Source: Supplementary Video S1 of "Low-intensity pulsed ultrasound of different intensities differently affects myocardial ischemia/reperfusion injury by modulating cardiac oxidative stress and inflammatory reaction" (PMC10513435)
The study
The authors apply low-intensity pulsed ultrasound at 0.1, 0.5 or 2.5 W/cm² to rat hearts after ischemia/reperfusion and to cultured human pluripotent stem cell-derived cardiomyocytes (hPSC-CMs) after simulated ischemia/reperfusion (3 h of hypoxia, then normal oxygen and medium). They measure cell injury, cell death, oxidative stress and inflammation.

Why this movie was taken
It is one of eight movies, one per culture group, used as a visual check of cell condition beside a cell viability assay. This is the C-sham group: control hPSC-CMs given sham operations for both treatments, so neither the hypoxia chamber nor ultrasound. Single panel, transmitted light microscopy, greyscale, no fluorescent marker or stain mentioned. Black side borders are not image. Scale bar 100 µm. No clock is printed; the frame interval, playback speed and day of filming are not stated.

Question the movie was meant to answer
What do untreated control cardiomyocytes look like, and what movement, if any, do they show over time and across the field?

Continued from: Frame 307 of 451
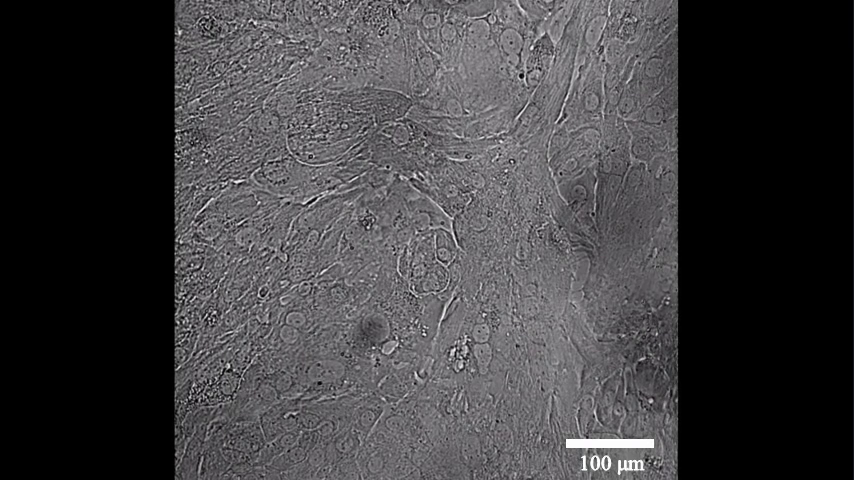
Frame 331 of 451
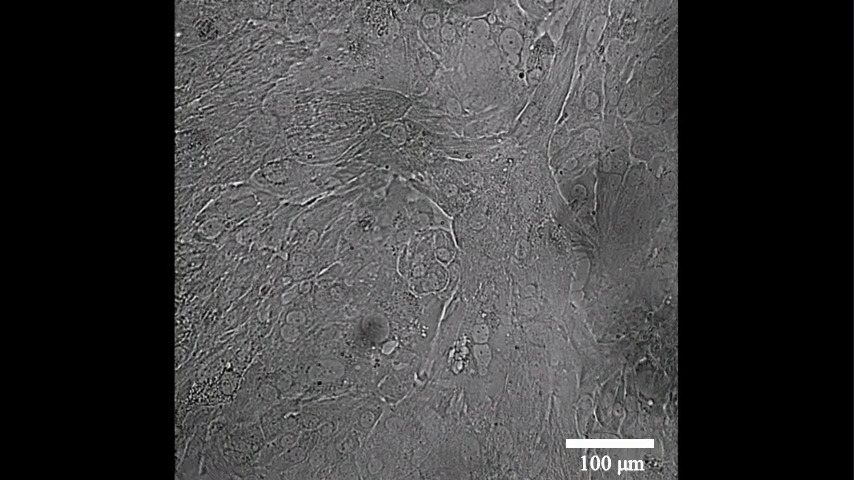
The sheet completes its relaxation, rests in diastole and then fires another beat on schedule. The last displacement in the long bundles beside the fan fades by about frame 310, and from there to frame 330 the large curved cell keeps its rounded lower border and the nucleus beside it stays oval. At frame 331 that border has almost vanished and the nucleus has narrowed. The onset follows the one at frame 298 by 33 frames, so the pacemaker keeps its rate.

This frame catches the beat early: cells above and around the curved cell and those lower on the left have moved only about 1 µm, roughly half their usual peak. The ringed body is drawn toward the curved cell, the direction of the first phase in earlier beats. Myosin is therefore probably engaged first in the aligned cells around the curved cell, with the granular cells at the left edge still being stretched. A dark granular clump in the upper left fades as the tissue shortens or thickens. The paired nuclei by the refractile clump and the fan of bundles hardly move yet. Slight texture changes near the fan in mid-rest came without displacement, so they were probably flicker.

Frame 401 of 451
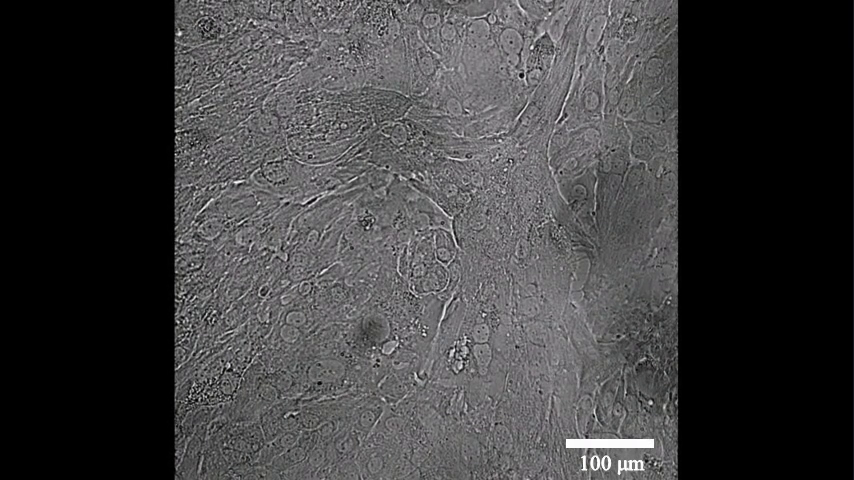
The sheet relaxes from one contraction, fires and completes another, and is in diastole at frame 401. After frame 331 the staged sequence runs its course: the curved cell's border returns, the ringed body is pulled about 4 µm toward the left edge, and all is still by about frame 343. The next beat begins at frame 363, when the cells around the curved cell shorten and the ringed body moves toward them. This partial state holds until frame 367, when the curved border is lost and the nucleus is narrowed; the image barely updates in between, so the true onset may lie anywhere in those frames. The lower cells on the left peak near frames 370 to 373 and the long bundles beside the fan near frame 375. Rest returns by about frame 376.

The interval from the previous onset is 32 to 36 frames, so the rhythm continues without a skipped beat. The curved cell again has a sharp, rounded border, its granules have spread out of their tight rows, and the dark granular clump is distinct once more. From frame 377 to 401 there is no second twitch, and tension appears fully released, with no contracture.

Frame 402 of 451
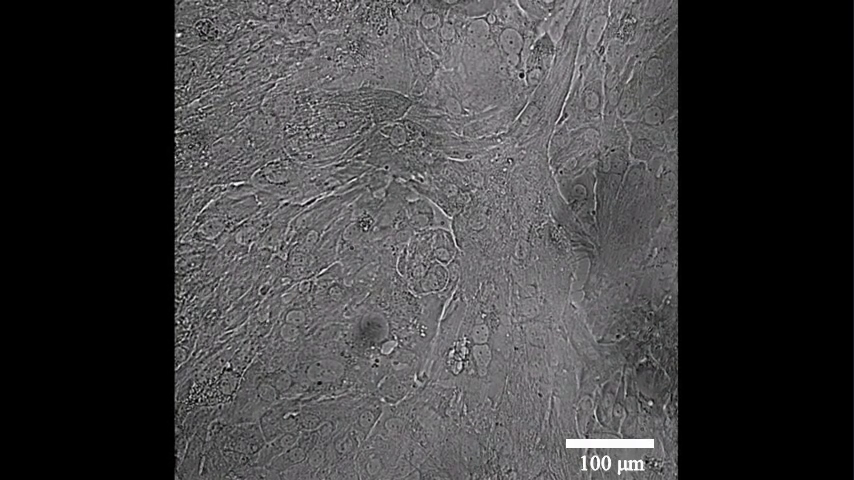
The sheet goes from diastole to visible shortening within a single frame. At frame 401 the large curved cell had a sharp, rounded lower border; at frame 402 that border is broken and faint, the nucleus beside it has flattened, and borders inside the rounded cell cluster have rearranged. Cells above and around the curved cell have already moved by more than 2 µm, those lower on the left by about 1 µm, and the ringed body between them is drawn toward the curved cell. Onset this fast fits an action potential triggering calcium release in coupled cells, though compression may sharpen the step.

The onset comes 35 to 39 frames after the previous one, which began between frames 363 and 367. This cycle may therefore be slightly longer than the average of about 34, probably because the pacemaker depolarised a little more slowly; no beat was missed. The early motion is concentrated in the upper left, while the bundles of the fan shift by about a micrometre or less and the long bundles beside it have barely begun. The right side thus shows no sign of leading.

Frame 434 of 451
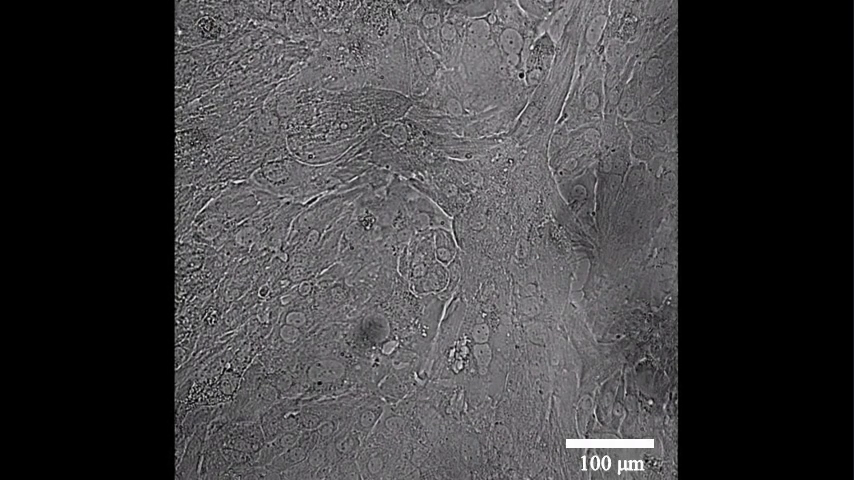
The sheet releases the contraction of frame 402 and is in diastole at frame 434. By frame 407 the large curved cell has regained its rounded lower border and the nucleus beside it is opening out. The cells lower on the left are then at their shortest: the ringed body, drawn 2 µm toward the curved cell at frame 402, has been pulled more than 4 µm toward the granular cells at the left edge by frames 406 to 407. It springs back by frame 408. The last small displacements, under 1 µm in the uppermost cells on the left and in the long bundles beside the fan, fade between frames 408 and 413.

The lag and the reversed direction have now recurred in beat after beat. They favour a real difference in when or how fast these cells build force, probably from calcium handling, myofibril content or local coupling, over any late sharpening of the image.

From frame 413 to 434 the cells hold their shape, with no early beat and no residual shortening. The current frame lies 32 frames after the last onset, so the next beat is due almost immediately on the average rhythm.

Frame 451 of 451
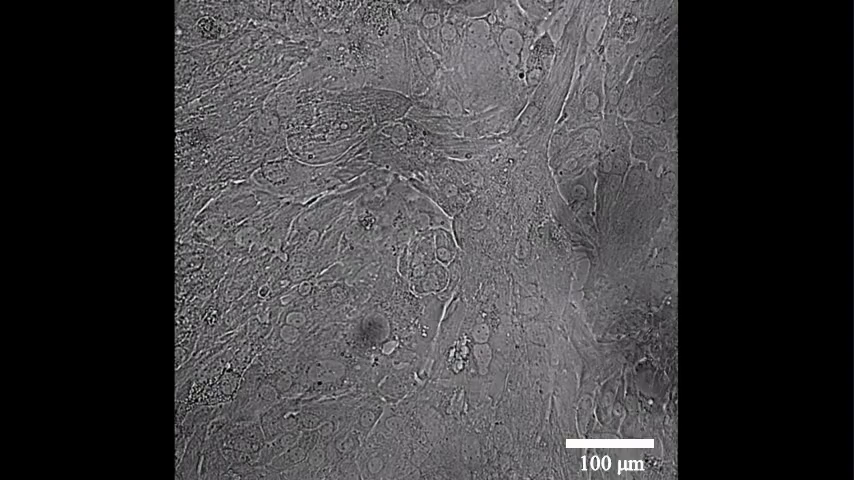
The sheet fires its last recorded beat at frame 436, then returns to diastole. At frames 436 to 437 the large curved cell's lower border is lost and the cells above and around it have moved by about 2 µm, drawing the ringed body toward them. At frame 438 the pull has reversed: the ringed body is about 4 µm displaced toward the granular cells at the left edge and stays so to about frame 441, while the curved border reappears by frame 440. The left-edge cells recover between frames 443 and 445, and the long bundles beside the fan by about frame 447.

The onset falls 34 frames after frame 402, the average interval, so the slightly longer cycle suggested before did not persist and was probably a brief variation in pacemaker depolarisation.

By frame 451 the cells are back in place to within about 0.2 µm across most of the field. The paired nuclei by the refractile clump moved about a micrometre with the beat and returned. The control sheet thus ends attached, rhythmically beating and without contracture, with visible shortening strongest on its fibrous left side and staggered between regions.

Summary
These joined human stem cell-derived cardiomyocytes beat spontaneously, and nothing in the movie disrupts the rhythm. Action potentials probably raise calcium, letting myosin shorten the cells. Calcium removal and elastic recoil then restore their shape. Neither voltage nor calcium is imaged.

I count 13 beats, beginning near frames 27, 60, 93, 127, 160, 195, 228, 264, 298, 331, 363, 402 and 436. The spacing averages about 34 frames and ranges from 32 to 39. The longest gap, before frame 402, may be shorter than it looks, because the image barely updates just after frame 363. No beat is skipped.

Each beat has an internal order. Cells around the large curved cell shorten first, within about three frames. The granular cells at the left edge shorten next, peaking two to seven frames after onset in most beats, while the curved cell is already recovering. The long bundles beside the fan peak last, usually at five to ten frames. The whole sheet is back at rest after 10 to 13 frames, so diastole fills about two thirds of the cycle. Resting landmarks late in the movie lie within about 0.2 µm of frame 1, so contraction is reversible, with no contracture, detachment or spreading cell death.

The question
The movie answers this partly. Untreated cardiomyocytes form a flat, confluent, attached sheet with oval nuclei and aligned fibrous bundles (frame 1). They beat steadily throughout: frames 128 and 402 show shortening, while frames 224 and 283 show rest.

Movement is small and uneven. It reaches 2 to 4 µm in the left half, a little over 1 µm near the long bundles, and about 1 µm or less at the fan and at the paired nuclei beside the refractile clump. Both sides begin to move at about the same time, and the right side does not lead, but peak shortening passes from region to region. Beats per minute cannot be given, and appearance alone does not measure viability.

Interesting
The sheet pulls against itself. In 11 of 13 beats a small ringed body below the curved cell is first drawn 1 to 2.6 µm toward that cell, and in every beat it then shifts about 4 µm the opposite way, toward the left edge. I am confident of this reversal; compression can shift its timing by a few frames but not create its direction. Normal conduction in such sheets, about 0.2 m/s (PMC5570338, PMC7511828), would cross the field in a few milliseconds, so the lag more likely reflects local differences in calcium release or force build-up, or poor local coupling, although the unknown frame interval prevents a firm test. In another study, contraction began at several sites although excitation travelled one way (PMC7511828). Simultaneous high-speed voltage, calcium and motion imaging would separate these causes.

Strong and weak regions also recur from beat to beat. This could reflect differing myofibril content, anchorage, or non-myocytes dragged by their neighbours. I am fairly sure of the pattern but not its cause. Traction force imaging, followed by troponin T and vimentin staining of the same field, would help.

A small group of dark granules below the centre wanders by about 6 µm, one way until about frame 150, back by about frame 250, then partly out again, and rearranges as it goes, while its neighbours return to the same place after each beat. It may be loose debris or vesicles moving by diffusion or transport. The wandering is clear but its identity is not. A medium wash, membrane dye and nocodazole would help distinguish them.

